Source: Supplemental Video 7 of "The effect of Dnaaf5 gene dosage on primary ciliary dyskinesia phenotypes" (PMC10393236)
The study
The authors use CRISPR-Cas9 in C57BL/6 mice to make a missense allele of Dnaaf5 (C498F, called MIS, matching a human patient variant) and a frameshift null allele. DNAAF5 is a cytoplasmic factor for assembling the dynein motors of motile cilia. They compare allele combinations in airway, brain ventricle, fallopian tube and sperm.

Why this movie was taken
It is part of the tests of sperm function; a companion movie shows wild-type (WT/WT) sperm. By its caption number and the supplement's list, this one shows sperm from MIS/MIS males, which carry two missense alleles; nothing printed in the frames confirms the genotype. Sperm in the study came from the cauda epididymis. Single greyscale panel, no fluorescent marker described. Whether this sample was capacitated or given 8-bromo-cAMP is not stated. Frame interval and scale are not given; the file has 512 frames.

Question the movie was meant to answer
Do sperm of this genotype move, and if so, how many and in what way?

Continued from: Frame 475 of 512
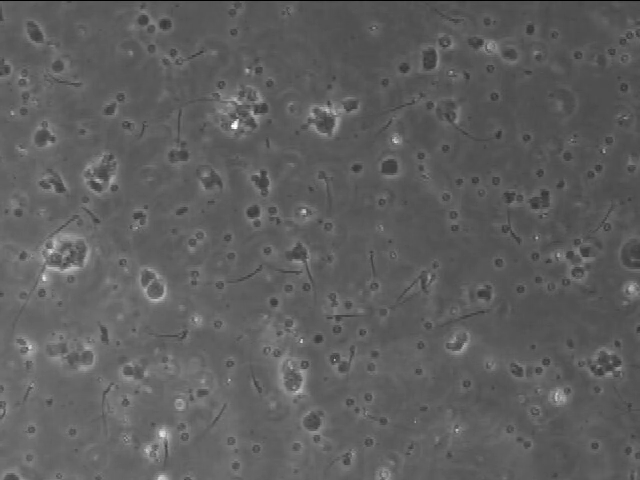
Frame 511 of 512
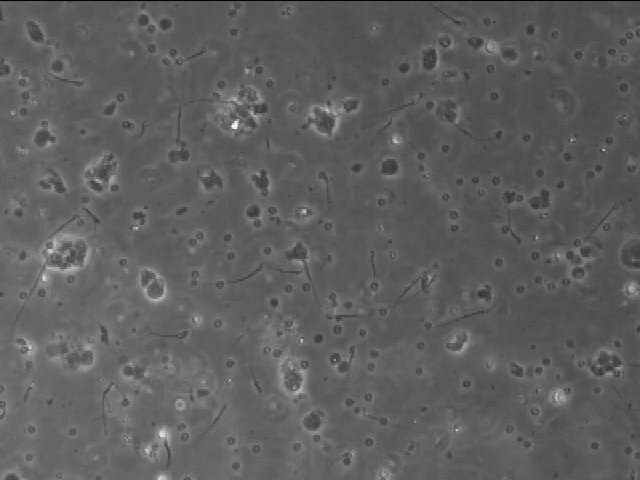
The active sperm are still beating in place as the recording ends, so their flagella keep enough ATP and working dynein for repeated strokes. The free central sperm bows and returns to straight while its hooked head stays put. The upper-left sperm makes about three more strokes and the top-edge sperm about five. The right-edge tail, still swinging, lies longer and straighter at its last phase. The speck of the short sperm spreads into a small dark piece of tail, the bottom-left tail curves below its attached upper end, and the horizontal sperm remains rigid.

Across the movie a minority of sperm visibly move, several of them in a steady rhythm, and none swims off; at most, thick ends swing slowly round an attached tail. If the genotype is MIS/MIS, the likeliest reading is that two missense copies allow some dynein assembly, enough for small oscillations but too little for effective propulsion. The movie cannot show which arms are missing. Adhesion may contribute to the lack of progress, but wild-type sperm in the companion movie, some also held by their heads, throw far larger bends, so adhesion alone does not explain the weak strokes.

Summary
Sperm swim when dynein arms, assembled beforehand with help from DNAAF5, slide microtubule doublets alternately on each side of the flagellum, sending bends toward the tip. These sperm have tails, but most lie still (frame 1). About 14 of some 33 tails that can be followed visibly move. Several beat in a sustained rhythm from the first frames to frame 511, each at its own pace: about 12 frames per stroke in the upper-left and right-edge sperm, about 7 in the top-edge sperm (clear from about frame 150), and 15-20 in the bottom-left and upper-left clump tails. Others, such as the free central and hook-headed sperm, flex in bouts. In the upper-left sperm the thin end usually lags the thick end, so a small bend probably travels down the visible tail, with rocking mixed in. One short sperm pivots out of focus by frame 271, reappears briefly near frame 285 and stays as a moving speck, so it is tethered. Regular rhythms that differ between neighbours need working dynein and ATP. No sperm swims off. Weak bending probably explains this, with adhesion contributing. Times are frame numbers because the interval is unknown.

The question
Largely answered for this field. Some sperm move: roughly two in five beat, flex or pivot in place, the rest show no clear motion, and none swims progressively. Frames 31-60 and 433-475 show rhythmic beating best, frames 161-181 a full stroke of the central sperm, and frames 1, 245 and 511 the lack of progress. In the wild-type companion movie tails throw bends several times larger, even where heads are held, and some cells travel. In the companion tracing movies about half the bright spots leave their places in wild type and almost none in MIS/MIS. The proportion here is an estimate, because some tails lie partly out of focus and the smallest flexes could be passive. Beat frequency in hertz needs the frame interval. Linking the defect to two missense copies still needs confirmed genotype and viability data, since dead sperm would also lie still.

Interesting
1. Neighbouring sperm beat at different, fairly steady rates while others never move. Dynein loading may vary from cell to cell, or the quiet cells may be dead or stuck. I am confident of the difference, not its cause. Viability dye, then dynein-arm staining of the same filmed cells, would test this.

2. Three beating sperm turn steadily over the movie: the right-edge tail becomes steeper, while the upper-left and top-edge tails lie flatter, each by roughly 25-35 degrees. Their thick ends swing through arcs about the thinner end. Lopsided strokes could be cranking tethered cells round. High confidence in the turning, low in the cause; slipping attachment or slow creep is an alternative. Fast three-dimensional imaging in non-stick chambers, with head tracking, would help.

3. The strokes are small but not slow. If the two movies share a frame rate, these tails beat at least as often as the large wild-type bends. Too few arms, or the loss of one kind, could shrink each bend while leaving the switching intact. Moderate confidence in the contrast, low in the mechanism. Calibrated high-speed recording, with electron microscopy of outer and inner arms, would tell.

